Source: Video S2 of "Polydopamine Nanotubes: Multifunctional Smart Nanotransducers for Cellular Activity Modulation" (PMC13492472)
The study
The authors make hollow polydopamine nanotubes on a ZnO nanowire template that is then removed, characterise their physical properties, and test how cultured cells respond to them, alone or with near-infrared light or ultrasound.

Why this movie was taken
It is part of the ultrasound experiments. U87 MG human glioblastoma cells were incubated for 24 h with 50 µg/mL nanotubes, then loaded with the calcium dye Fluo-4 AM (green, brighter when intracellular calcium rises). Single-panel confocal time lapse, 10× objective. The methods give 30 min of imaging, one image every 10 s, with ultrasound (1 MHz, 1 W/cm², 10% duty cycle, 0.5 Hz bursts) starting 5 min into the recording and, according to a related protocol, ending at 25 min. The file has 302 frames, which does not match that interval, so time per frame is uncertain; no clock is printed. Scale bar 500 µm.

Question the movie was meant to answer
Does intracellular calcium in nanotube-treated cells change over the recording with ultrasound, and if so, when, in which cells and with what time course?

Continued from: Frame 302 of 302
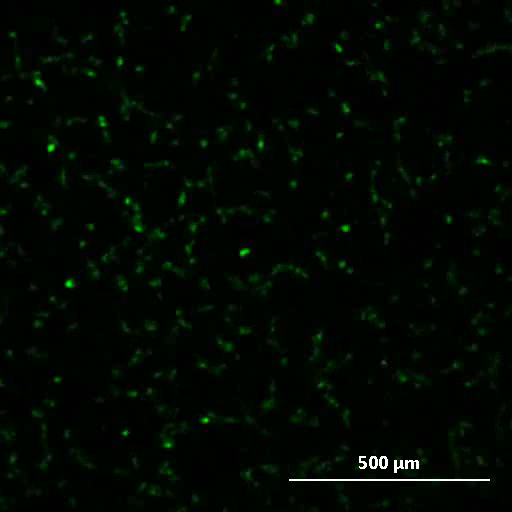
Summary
U87 MG cells hold cytosolic calcium low with SERCA and plasma-membrane pumps; ER release or membrane influx raises it briefly, and Fluo-4 reports the rise. Times below assume 6 to 10 s per frame. At the start a few cells fade, as they also do in the recording without nanotubes. Firing is then sparse: about 8 sharp rises between frames 9 and 75 (about 0.12 per frame), including brief flashes near frames 35, 39 and 45. From about frame 75 to 200 it is roughly four times as frequent (about 59 rises, 0.47 per frame), and afterwards about half that (0.21 per frame). The share of cell bodies more than 1.5 times above their early level climbs from under 1% near frame 40 to about 19% near 157, and falls to about 9% near 285 to 295. Many rises take one or two frames, as at 86, 113 and 152, and decline more slowly, as expected for brief release or influx followed by pumping. Others last minutes: one lower cell stayed bright from 112 to about 181. Most cells never fire, and no wave crosses the culture.

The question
Yes, calcium changes, in a scattered minority of cells and without a synchronous response. No common rise marks either candidate ultrasound onset (frame 31 or 50) and no abrupt drop marks either stop (151 or 250). Firing increases around frame 75, about 2.5 minutes after onset at 6 s per frame or 7 minutes at 10 s, and declines after about 200. Video S1, ultrasound without nanotubes, gives about 10 sharp rises in 259 cell bodies over 326 frames, against about 87 in 335 bodies here, roughly seven times fewer per cell. This agrees with the authors' statement that ultrasound triggers transient elevations when piezoelectric nanotubes are present. Quiet cells also brighten by up to about 10% between frames 60 and 100 in both movies, so that small shared shift is not specific to nanotubes. What remains open: each condition is one recording, this file's condition is identified only by order, the clock is missing, and there is no movie of nanotubes without ultrasound. The comparison therefore supports an effect of nanotubes on firing, but cannot show that ultrasound is required or that piezoelectric charge is the mechanism.

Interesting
1. Some cells fire repeatedly: the branched cell or pair twice, for about 20 to 25 frames each, a short cell at frames 225 and 234, an upper-right cell near 139, 172 and 267, and an elongated upper-left cell near 141 and 291. Repetition is certain; a special excitable subset is not, because about as many repeats are expected if events fall on cells at random. Test with longer recordings, nanotube imaging in the same cells, and blockers of IP3 receptors or KCa3.1, whose activity cycles with calcium oscillations in U87 cells (PMC6213908).

2. At least three compact cells step up and stay high to the end: one at the left (142), one near the centre (147) and one in the branched cluster (186). Sustained influx, injury or rounding could explain this. The change is clear, its meaning uncertain. Test with a ratiometric dye, brightfield and a death marker.

3. Neighbours sometimes fire in sequence (frames 152 to 158, 182 to 186, 234 to 237), but over the whole movie cells 50 to 150 µm apart do not fire together more often than chance. Cell-autonomous firing is the simpler reading. Closely touching cells remain untested; apyrase and carbenoxolone would show whether ATP or gap junctions link them.

